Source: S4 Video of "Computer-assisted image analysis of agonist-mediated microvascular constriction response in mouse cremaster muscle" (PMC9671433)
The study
The authors film the exposed cremaster muscle of living, anaesthetised male C57BL/6 mice, fed a standard or high-fat diet, and develop software to find vessel walls and measure vessel diameter and blood flow before and after histamine.

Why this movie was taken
It shows the software's border highlighting in muscle given histamine (analysed dose 1 mM; recording began 1 min after it was applied). Single panel, transmitted light through a 50x objective, no fluorescent marker. The white lines are the highlighted vessel border and are not part of the tissue; the method builds the segmentation from the variance of each pixel's grey level over a 50-frame interval chosen for little tissue movement. Cameras ran at 2000 frames/s, so these 50 frames probably cover about 25 ms, but no clock is printed. Scale 0.34 µm per pixel (field about 218 µm wide). The diet group, and which outlined vessel was measured, are not stated.

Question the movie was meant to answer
After histamine, where do the vessel borders lie, and what moves inside and outside them?

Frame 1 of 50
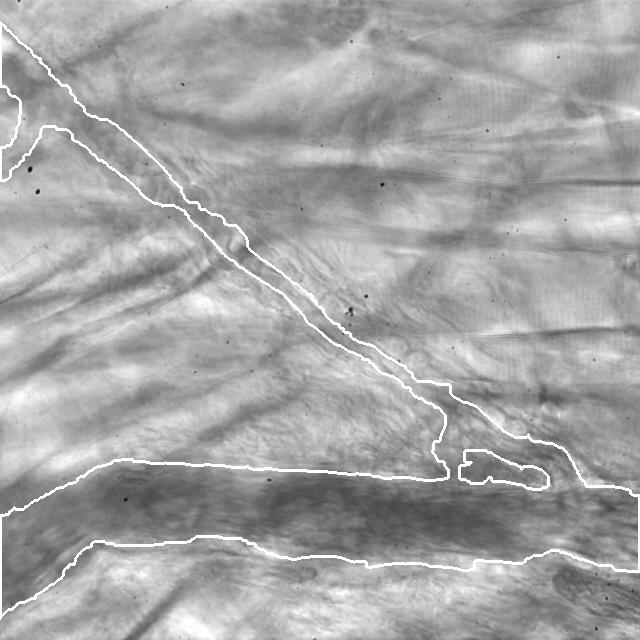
The blood vessels here supply cremaster, a thin skeletal muscle whose fibres show faint cross-striations beside them. A broad vessel, about 30 µm across within its outline, joins a slender one that narrows from roughly 12 µm to 5–6 µm before widening at the junction. Endothelium lines such vessels; smooth muscle or pericytes around it can set diameter, and so resistance and red-cell delivery. One frame cannot show flow direction.

The recording itself has no baseline, and 25 ms is too brief for much wall movement. But the paper's film of this same field, labelled simply as an arteriole without histamine, shows the slender vessel's blood column about 25 µm across and the broad vessel, near the junction, about 45 µm. Both are much narrower here, so smooth muscle has probably contracted. In mouse gluteus muscle, histamine dilated arterioles at low doses but constricted them at 10–100 µM (PMC6706056), which fits 1 mM. Plasma leakage cannot be judged.

Haemoglobin probably darkens the broad lumen, and streaks along its axis fit densely packed flowing cells. In the narrowest stretch, red cells, about 6 µm wide in mice, would have to deform and pass singly. Rounded profiles beside it may be wall-cell nuclei or perivascular cells. Because the border encloses changing grey levels, it traces the moving blood column more than the outer wall; the excluded island at the junction may be tissue or nearly still blood.

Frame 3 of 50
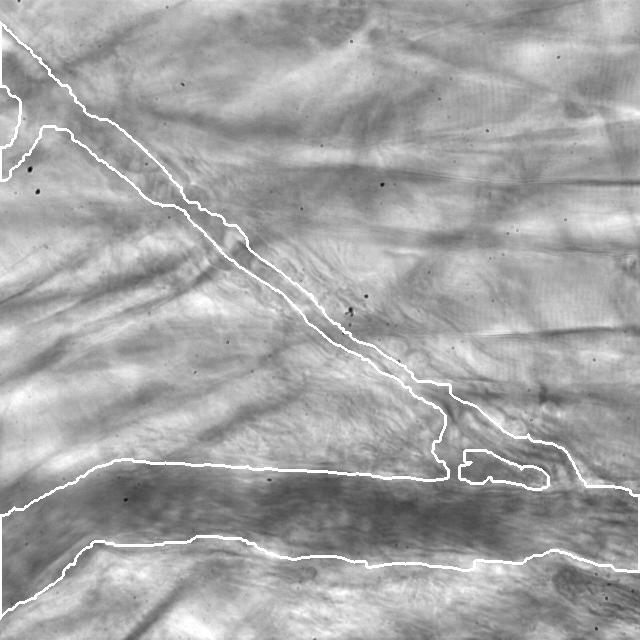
Red cells run through the broad vessel past the junction toward its bend, and some turn off into the slender vessel. Over this roughly 1 ms, the texture in the broad lumen moves 4–6 µm that way, about 4–6 mm/s, and cells leave through the opening at the island's far end, then run along the slender vessel away from the junction. Blood divides here rather than collects, so the broad vessel feeds the slender one, as an arteriole does.

The large dark region past the junction does not travel: its edge shifts by less than a micrometre while cells stream through it. It is probably shading fixed by lumen depth or overlying tissue, not one pack of red cells.

Where the slender vessel widens at the junction, a dark streak lengthens as red cells are drawn toward the narrower channel. In its wider upper part, farther from the junction, cells move at only about 2 mm/s. Muscle striations hold position and no wall movement is visible, so this interval says nothing new about tone.

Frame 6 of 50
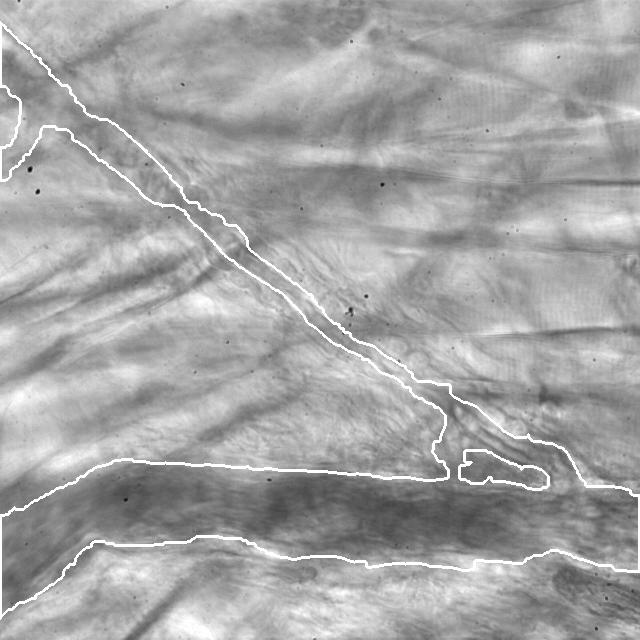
The broad vessel goes on dividing its blood between the bend and the slender branch. Over this roughly 1.5 ms, cells in the broad lumen advance about 7–9 µm toward the bend while the edge of its dark region stays within about a micrometre, which supports fixed shading.

At the junction, dark streaks lengthen into nearly parallel bands running past the excluded island to the slender vessel's mouth. They are probably red cells stretched and aligned by shear, with paler plasma between them. They leave the broad lumen almost at right angles at the island's far end, at roughly 7 mm/s, and pass along the island at about 5–6 mm/s.

From the same mouth, a second, much slower stream, near 1.5 mm/s, turns back beside the island's near end. It fades a few micrometres short of the broad lumen, so it is probably a small side branch leaving the focal plane rather than a second opening.

Farther up the slender vessel, a pale rounded patch loses contrast as cells pass through it at about 3 mm/s. Muscle striations stay put.

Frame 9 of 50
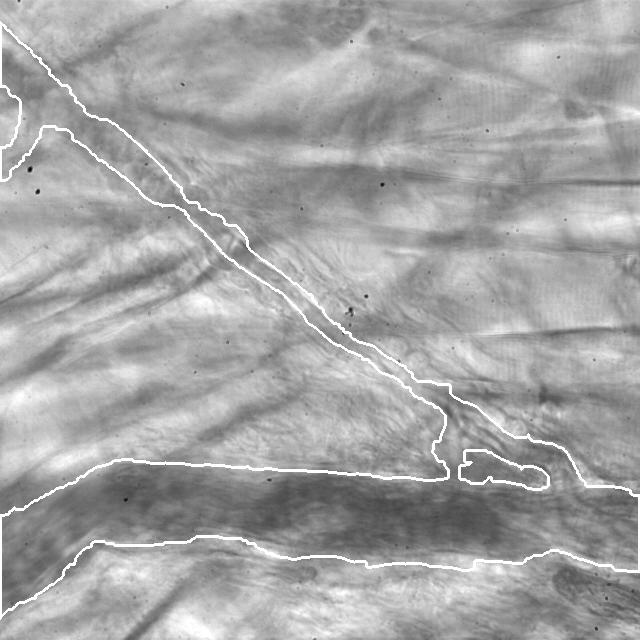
The broad vessel keeps sending most of its blood toward the bend and some into the slender branch. Over these roughly 1.5 ms, red cells in the broad lumen advance about 6–9 µm, while the dark region's edge only wavers by a micrometre or two as differently packed cells cross it.

At the junction, the rear ends of the parallel bands draw up past the excluded island toward the slender vessel's mouth, at about 5–6 mm/s. This is outflow into the branch: a group of red cells has left the broad lumen, and paler, plasma-rich blood follows behind it.

Farther up the slender vessel, a pale, sharp-edged patch stands out again near its earlier place. Cells cross it, so it is probably a clear window between dark muscle-fibre borders that lie across the vessel, brightened or dimmed by whatever passes beneath.

Outside the border, fine capillaries in the muscle also carry blood, at roughly 0.5–1.5 mm/s. The outline therefore omits some perfused vessels. The muscle fibres themselves hold still, and no wall movement is visible.

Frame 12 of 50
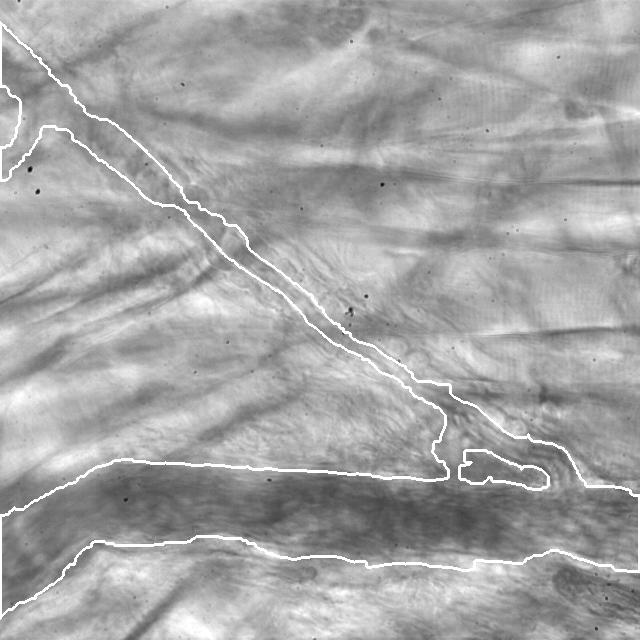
Blood keeps streaming through the broad vessel toward its bend at the same pace: over these roughly 1.5 ms, its cells advance about 7–10 µm. The edge of the dark region below the excluded island merely wavers and blurs, as expected of shading fixed in place while cells pass through it.

At the junction, curved bands now stand out around the island's far end, where they turn out of the broad lumen and run on toward the slender vessel's mouth. They mark sheared red cells following curved streamlines into the branch. A darker group of cells meanwhile nears the branch's narrow stretch and slows by about half, to 2–3 mm/s, where the stream bunches and part of it turns off into the slow side channel.

In the slender vessel, the pale patch stays in place while cells cross it at about 3 mm/s, so a fixed window over moving blood fits best. The muscle shows no clear movement.

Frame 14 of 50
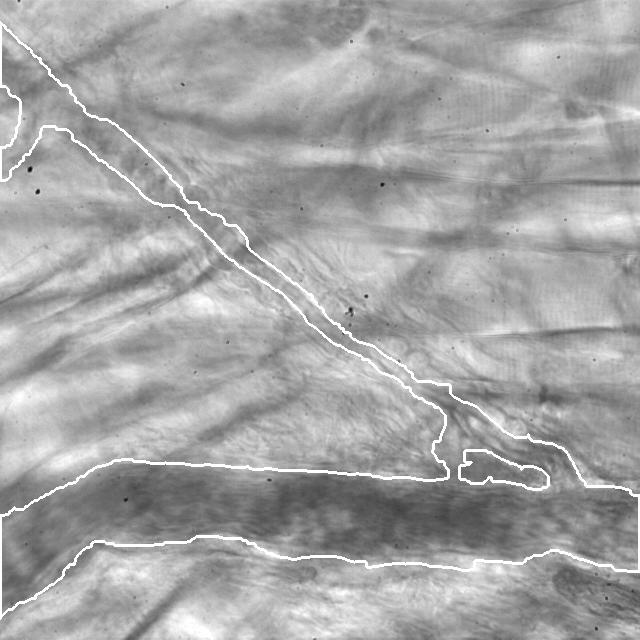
Red cells keep streaming through the broad vessel toward the bend. Over this roughly 1 ms, pale patches within the dark region, probably small plasma-rich gaps, shift about 5 µm that way along with the cells around them, while the region's far edge darkens without advancing, as fixed shading would.

The slender vessel slants toward the bend, but that slant does not mean a gentle turn: the branch opens on the far side of the island, so cells leave the broad lumen almost at right angles and then bend to run alongside the island.

There the curved bands fade as one group of cells passes, and dark streaks sharpen at the slender vessel's mouth as earlier cells arrive and bunch at its entrance. The pale patch farther up loses contrast in place while cells cross beneath it. The muscle and vessel walls show no clear movement.

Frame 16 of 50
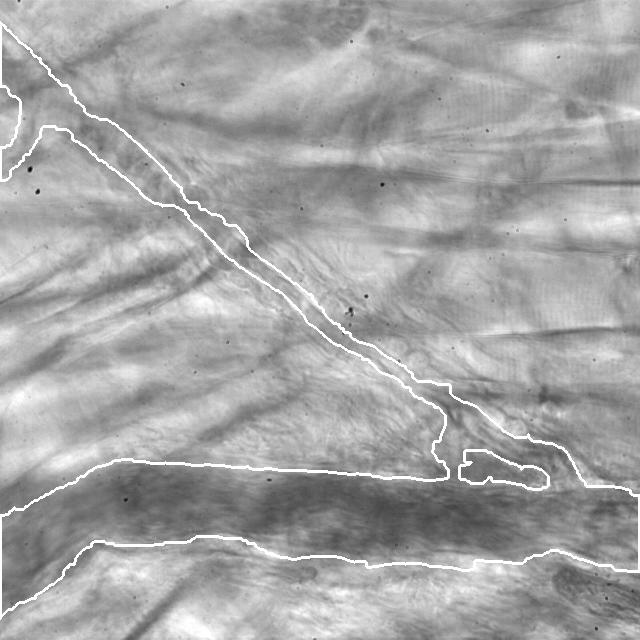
Red cells are still streaming through the broad vessel toward the bend, and over this roughly 1 ms they move about 4–6 µm. Their pattern changes as they go, because cells at different depths and distances from the wall travel at different speeds. Plasma-rich gaps persist mainly toward the wall opposite the junction, where the lumen also looks paler throughout.

Both ends of the dark region stay almost in place. A passing pack should advance at both ends, so much of this darkness is fixed, probably from a deeper blood column or tissue above or below it.

Upstream of the junction, a compact dark clump, probably crowded red cells, comes into view in the broad lumen and heads toward the branch opening. At the slender vessel's mouth, the dark streaks shift toward the branch as sheared cells pass. Muscle striations and vessel walls hold still, so this interval adds nothing about histamine's effect on tone.

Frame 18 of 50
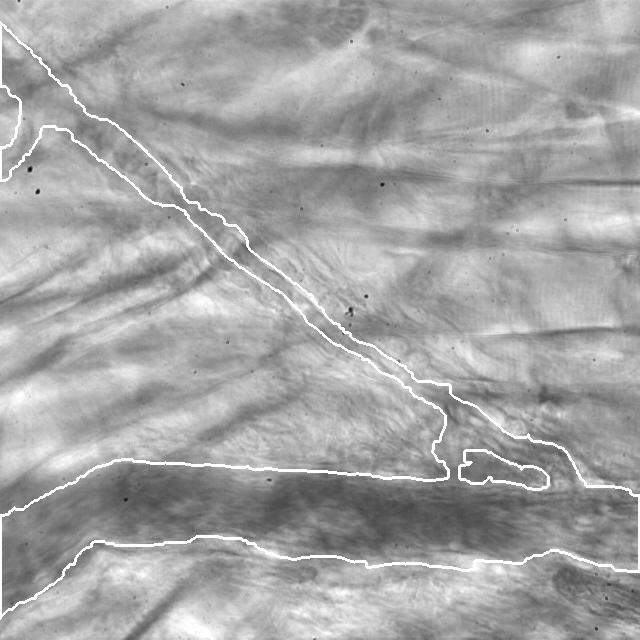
Red cells are still streaming through the broad vessel toward the bend, about 5–6 µm over this roughly 1 ms. Just below the excluded island, mottled blood gives way to longer, finer streaks parallel to the wall. These probably mark red cells drawn out by shear, which is steepest near a wall; in other work, such stretching and alignment lowers blood's resistance to flow.

The dark region's edges stay almost in place while the texture within them moves on. Fixed darkness, such as a deeper lumen or overlying tissue, with cells flowing through it, explains this.

Upstream, the dark clump of red cells comes abreast of the branch opening, with a paler gap close behind it. At the slender vessel's mouth, the forked dark streak fades to a thinner one as its cells move on, some into the narrow stretch and others into the slow side channel. The muscle and walls show no clear movement.

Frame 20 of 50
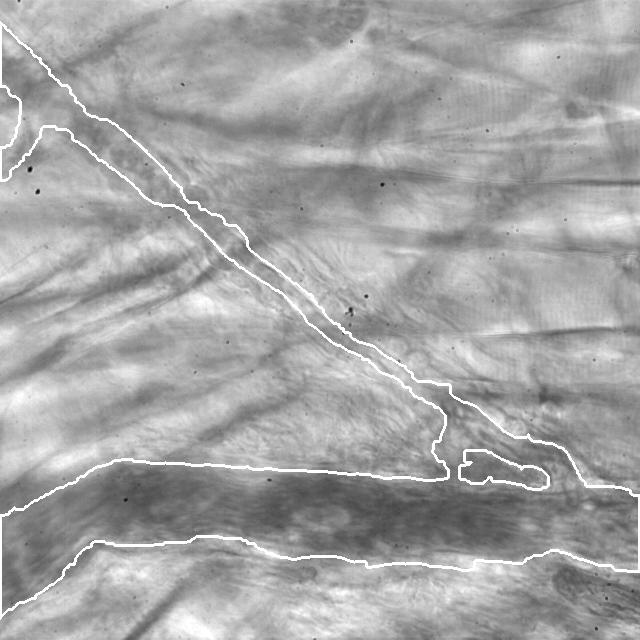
Red cells are still streaming through the broad vessel, and a pale, oval, rim-like profile now stands out among them in midstream, between the junction and the bend. It measures roughly 15–20 by 8 µm and forms over a stretch that stays rather pale throughout. It is probably a plasma-rich gap between red cells, or a leukocyte, which would look pale because it lacks haemoglobin; its length fits a gap or a deformed cell better than a round one.

Over this roughly 1 ms the pattern is carried about 4–5 µm toward the bend, with the cells around it. In other work, histamine makes leukocytes roll along venular walls, but rolling is far slower and would hug the wall, so this profile is no evidence of it.

At the island's far end, dark red cells from the clump turn out of the broad lumen into the branch opening, with a bright gap following. The muscle and walls show no clear movement.

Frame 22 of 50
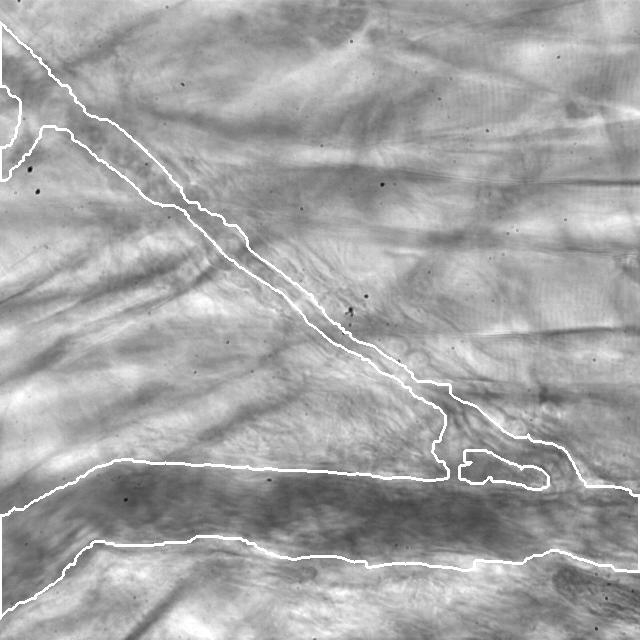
Red cells keep streaming through the broad vessel, and the pale oval profile in midstream has broken up. Over this roughly 1 ms it is carried another 4–5 µm toward the bend while its rim dissolves into faint streaks among the surrounding cells. A leukocyte, with its stiff nucleus, should hold its shape that long, so a short-lived plasma gap closed by neighbouring red cells is now more likely, although cells crossing above or below could also hide one.

At the island's far end, the bright gap that trailed the dark clump turns into the branch, and the clumped cells ahead of it are drawn into curved bands. At the slender vessel's mouth, short dark clumps give way to longer, nearly parallel streaks as red cells are drawn out on their way into the narrower channel. The muscle and vessel walls still show no movement.

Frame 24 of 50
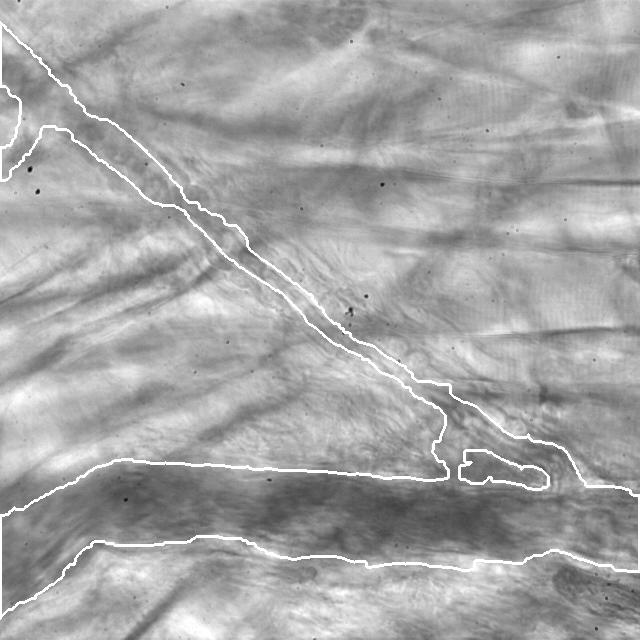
Red cells are following the broad vessel around its bend, where their fine streaks turn from lengthwise to oblique and stay nearly parallel to the wall. Over this roughly 1 ms they move about 6 µm along the curve, away from the junction, at close to 6 mm/s. The orderly turning fits laminar flow: in vessels this small, viscosity outweighs inertia, so blood should round a bend without eddies.

The broad dark and pale zones on either side of the paler stretch before the bend hardly shift while the streaks within them travel. Part of the shading is therefore fixed, from lumen depth or overlying tissue, and is a poor measure of red-cell packing.

At the slender vessel's mouth, the long streaks break into shorter, mottled ones as new cells arrive and slow before the narrow stretch. Beyond it, a pale, plasma-rich gap moves along the narrow channel away from the junction. The muscle and walls show no clear movement.

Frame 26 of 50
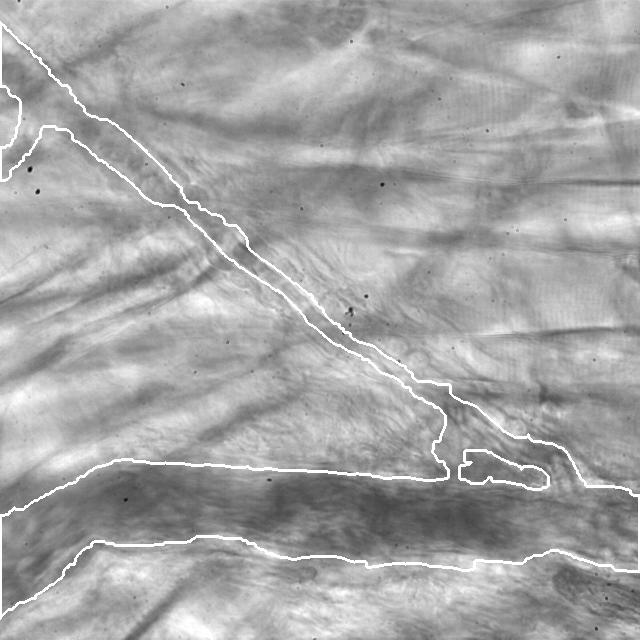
Red cells are still streaming through the broad vessel and dividing at the junction, and over this roughly 1 ms the clearest turnover is where they leave for the branch. The curved bands hugging the island's far end break up into more upright streaks beside a dark patch as new cells leave the broad lumen at about 7 mm/s. Short, nearly parallel streaks gather at the slender vessel's mouth, where earlier cells slow and bunch.

The slow stream beside the island's near end shows a dark curl moving away from the mouth at roughly 1.5 mm/s, again like a small side branch dipping out of focus.

In the broad vessel, cells advance about 4–6 µm toward the bend, while the dark region's edges stay within a micrometre or so. Farther along the slender vessel, the plasma-rich gap advances through the narrow stretch, and the fixed pale patch stays where it was. The muscle and walls show no clear movement.

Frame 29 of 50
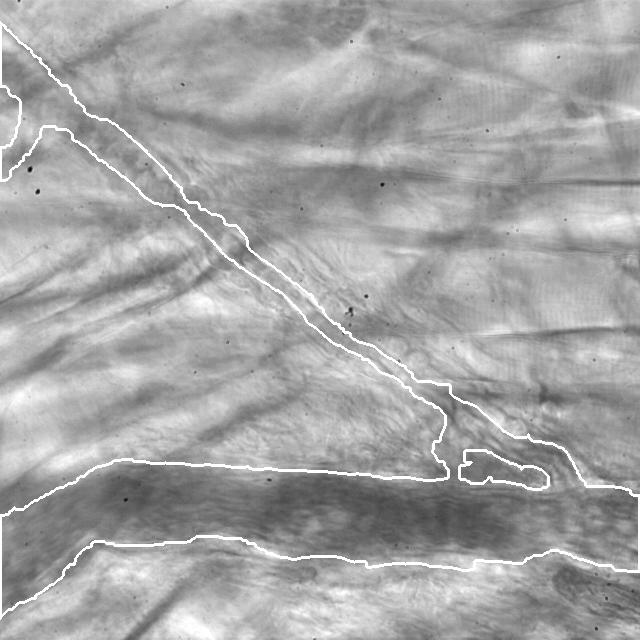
Red cells keep leaving the broad vessel around the excluded island, and over this roughly 1.5 ms their streaks join into a more continuous path into the branch. The upright streaks at the island's far end give way to curved bands, and long oblique streaks sharpen between there and the slender vessel's mouth, where several short streaks merge into one narrow dark streak. Similar bands have faded and returned here before, because successive cells follow nearly the same streamlines, as expected in viscous, laminar flow. Some recurring darkness at the mouth does not move and may be a fold or cell of the wall beneath them.

Farther along, the plasma-rich gap advances about 8–9 µm through the narrow stretch, at 5–6 mm/s.

In the broad vessel, cells keep moving toward the bend while the dark region's edge stays put. The rounded profiles beside the junction hold still, consistent with perivascular cells or wall-cell nuclei, and no wall movement is visible.

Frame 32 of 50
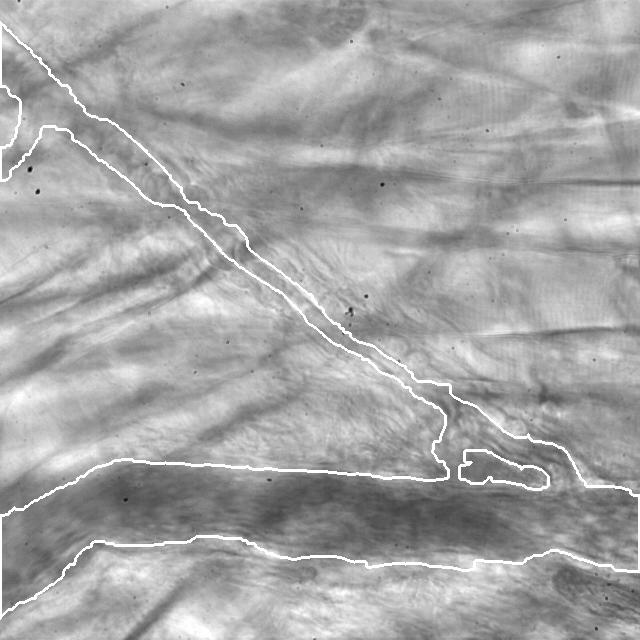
Red cells are still dividing at the junction, and over this roughly 1.5 ms the slender vessel shows the more telling turnover. At its mouth, the single narrow dark streak loosens and re-forms as a pair of curved bands beside the wall. Red cells bend and regroup as they slow before the narrow stretch, so moving cells, not only a fixed wall fold, shape this streak. Farther along the narrow stretch, the pale, plasma-rich gap advances about 8 µm away from the junction. In other narrow microvessels too, red cells often pass in trains separated by plasma.

In the broad vessel, cells keep moving toward the bend at about 4–7 mm/s, faster where the lumen is narrower upstream of the junction. The dark region's edge looks more ragged as cells moving at different speeds cross it, but it does not travel. The muscle and walls show no clear movement.

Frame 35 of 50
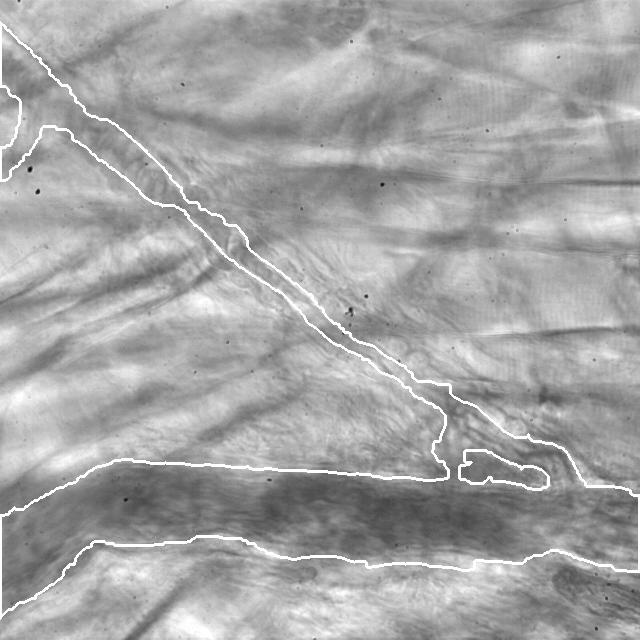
Red cells keep leaving the broad vessel at the junction, and over this roughly 1.5 ms a dark band forms along the branch's outer wall. Faint upright streaks at the island's far end give way to it as red cells turn out of the broad lumen and are drawn along the bend toward the slender vessel, at about 7 mm/s in the opening and 5 mm/s beside the island. At the slender vessel's mouth, the paired curved bands pass through a blurred, elongated streak into a small forked one. The fork sits where blood parts between the narrow stretch and the slow side channel; cells passing over a fixed dark fold could give this recurring shape.

Farther up, the pale patch regains its outline as a pale, rimmed profile, probably a cell or the gap between cells, crosses it at about 2–3 mm/s. Just downstream of the junction, the plasma-rich gap moves on through the narrow stretch. In the broad vessel, cells stream toward the bend beneath fixed shading. The muscle and walls show no clear movement.

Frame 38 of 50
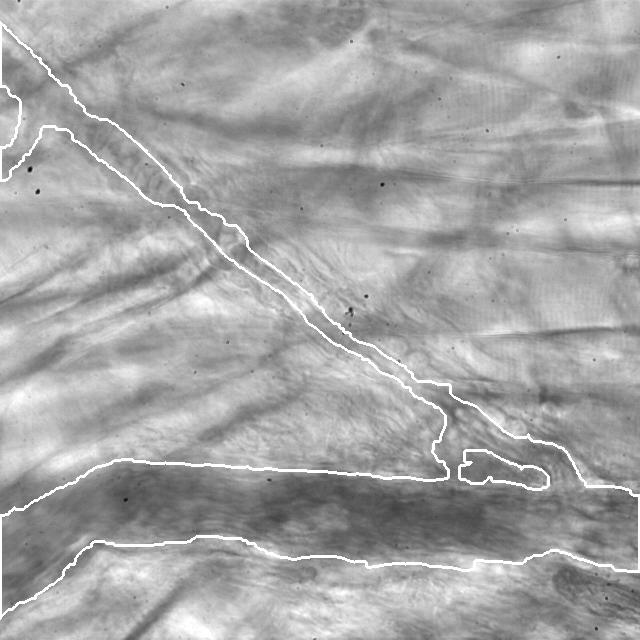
Blood in the broad vessel flows steadily toward the bend, about 6–8 µm over this roughly 1.5 ms, or 4–5.5 mm/s. The darkest part of the shaded region pulls back a few micrometres on that side as paler, streaked blood crosses it, but its main boundary hardly moves, so the shift reflects passing cells rather than a travelling front.

At the slender vessel's mouth, the small dark fork blurs, then reappears in nearly the same place as the next cells reach the parting of the streams. The dark band curving past the island's far end fades as its red cells move on into the branch.

In the wider upper part of the slender vessel, crosswise arcs stand out. They move together away from the junction at about 2 mm/s, so they are closely packed red cells travelling in a train, not wall cells. Nearer the junction, the narrow stretch brightens as the plasma-rich gap passes. The muscle and vessel walls show no clear movement.

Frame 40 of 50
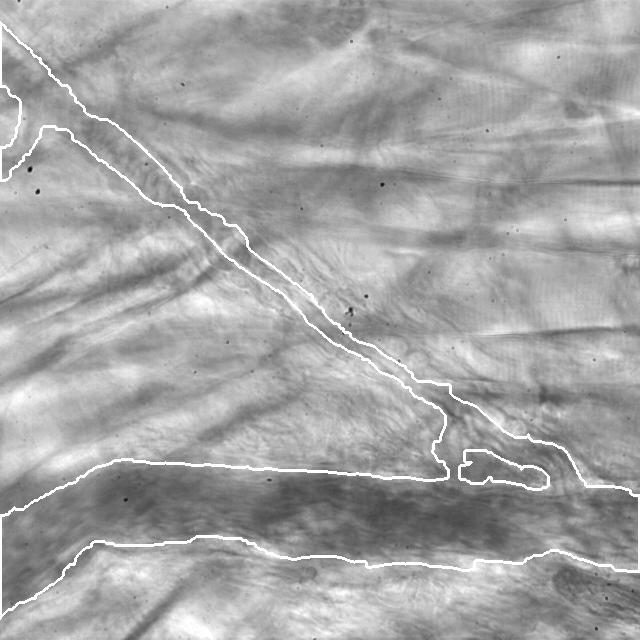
Blood keeps moving through the broad vessel toward the bend, about 4–6 µm over this roughly 1 ms. As it does, the darkest part of the shaded region extends a few micrometres back toward the junction, because freshly arriving, more densely packed red cells fill in there; the cells themselves do not reverse. The region's main boundary stays where it was, so this is a change of packing over fixed shading.

At the island's far end, several parallel bands of red cells turn out of the broad lumen into the branch. At the slender vessel's mouth, the small fork sharpens and then loosens into oblique streaks as cells cross it, perhaps over a fixed fold or wall cell.

Farther along, the bright part of the narrow stretch dims as the plasma-rich gap moves on, another 3–4 µm away from the junction, and red cells replace it. The muscle and vessel walls show no clear movement.

